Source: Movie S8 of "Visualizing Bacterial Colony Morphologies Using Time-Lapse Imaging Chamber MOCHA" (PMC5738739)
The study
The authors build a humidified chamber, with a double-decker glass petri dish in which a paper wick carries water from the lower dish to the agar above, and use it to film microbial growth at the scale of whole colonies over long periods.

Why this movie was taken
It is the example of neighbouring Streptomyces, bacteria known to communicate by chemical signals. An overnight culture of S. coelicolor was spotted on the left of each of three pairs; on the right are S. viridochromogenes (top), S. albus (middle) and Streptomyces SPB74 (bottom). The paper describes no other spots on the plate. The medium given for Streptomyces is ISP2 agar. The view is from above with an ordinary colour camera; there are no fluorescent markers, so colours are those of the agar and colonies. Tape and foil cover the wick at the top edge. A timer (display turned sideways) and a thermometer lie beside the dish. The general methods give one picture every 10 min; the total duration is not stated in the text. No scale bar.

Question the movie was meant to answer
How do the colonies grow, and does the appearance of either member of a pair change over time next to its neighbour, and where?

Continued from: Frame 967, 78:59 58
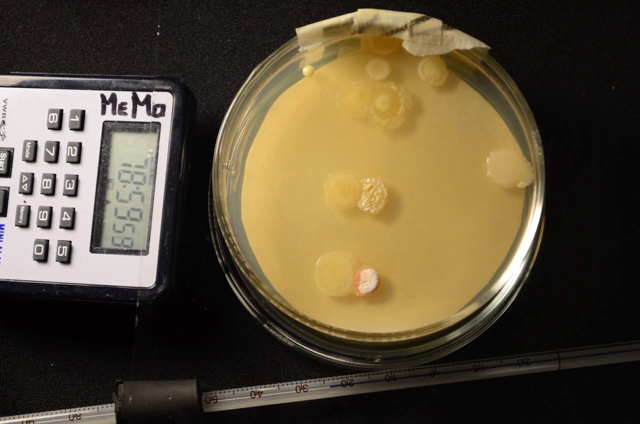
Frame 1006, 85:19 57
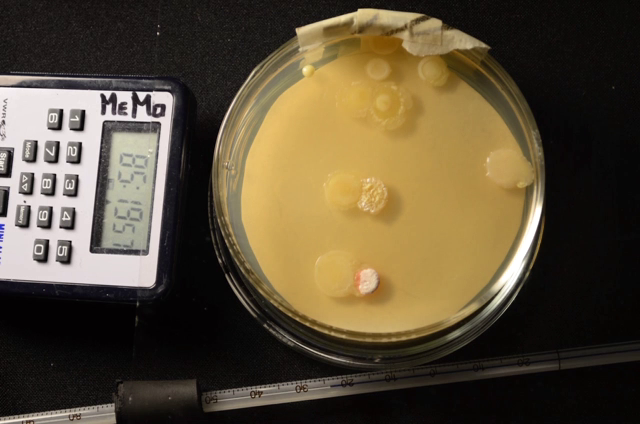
SPB74 keeps its two-part state over these six hours (about 185 h if the timer has wrapped once): an orange-red border along S. coelicolor and a white, rough surface elsewhere, probably aerial hyphae. The border still deepens a little, continuing the trend of the previous day at a similar or slower pace, so pigment is probably still accumulating. The white area doesn't creep over it; the contact-side mycelium is therefore not simply catching up within hours, though a slower lag in aerial growth remains possible.

The red also stays sharply confined, with no clear spread through S. coelicolor or into the open agar. That suits a pigment held in or on hyphae, as prodiginines largely are in other streptomycetes, better than a freely diffusing one, but it does not show which partner makes it.

S. viridochromogenes has a slightly smoother-looking centre, which may be only moisture or lighting. The S. coelicolor colonies keep their amber or pale discs, S. albus stays wrinkled and notched at the contact, and neither visibly advances much. The other two contacts remain free of red.

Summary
Streptomyces spread by hyphal tip extension and branching, then may raise aerial hyphae over the older substrate mycelium. Bare agar at 0 h carried visible colonies by about 19 h, with S. albus following at 23–33 h and SPB74 at 40–48 h. From about 67 to 95 h margins moved little. The timer then restarted (100 h added below). Each S. coelicolor turned from yellow to amber or dull, earliest toward its partner: about 89–99 h beside S. viridochromogenes, 114–126 h beside SPB74 and 139–145 h beside S. albus. Renewed spreading accompanied or followed, and contact brought no clearing. S. viridochromogenes became lobed; S. albus enlarged but grew notched at the contact. SPB74 turned orange-pink, then whitened from about 132 h, probably under aerial hyphae, except on a strip facing S. coelicolor; that strip became orange at 148–154 h and was still reddening at 185 h. No red or blue pigment spread into the agar. Stray growths shared the plate.

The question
Largely yes for what and where. Growth is staggered and slow, and each strain develops its own texture. The strongest neighbour-facing change is in SPB74: its strip against S. coelicolor stays unwhitened from about 133 h, then turns orange-red (display 57:20, 78:59, 85:19). S. coelicolor's loss of yellow also starts on the facing side, clearly beside S. viridochromogenes and SPB74, weakly beside S. albus. S. albus is indented where it meets S. coelicolor; S. viridochromogenes' rings and lobes show no clear facing bias. The cause is not shown: signalling, antibiotics, nutrient competition and wetness remain possible, with one pair each, no solitary controls, stray growths present, and every partner on the same side, away from the lamp.

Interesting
First, SPB74's facing strip failed to whiten about 15 h before it coloured, so blocked aerial growth and added pigment may be separate steps. I am fairly sure of the sequence, not the mechanism. Solitary SPB74, pairs at graded distances, electron microscopy of the strip, and imaging mass spectrometry with prodiginine-deficient S. coelicolor would test it.

Second, S. coelicolor showed no red or powdery surface, although with these same three partners on ISP2 agar it makes red pigments, and both its red and normally blue antibiotics look red there (PMC8510531). Humidity, inoculum or spacing may differ. I am confident of the appearance, not the cause. Solitary and paired colonies at several humidities would test it.

Third, S. coelicolor's yellow-to-amber change went with renewed spreading in all three pairs, up to two days apart. Loss of an early yellow metabolite such as coelimycin (PMC6667686) as growth conditions change is a guess. I am fairly sure of the order of pairs, less of the link. Coelimycin mutants, and partners placed on opposite sides, would test it.

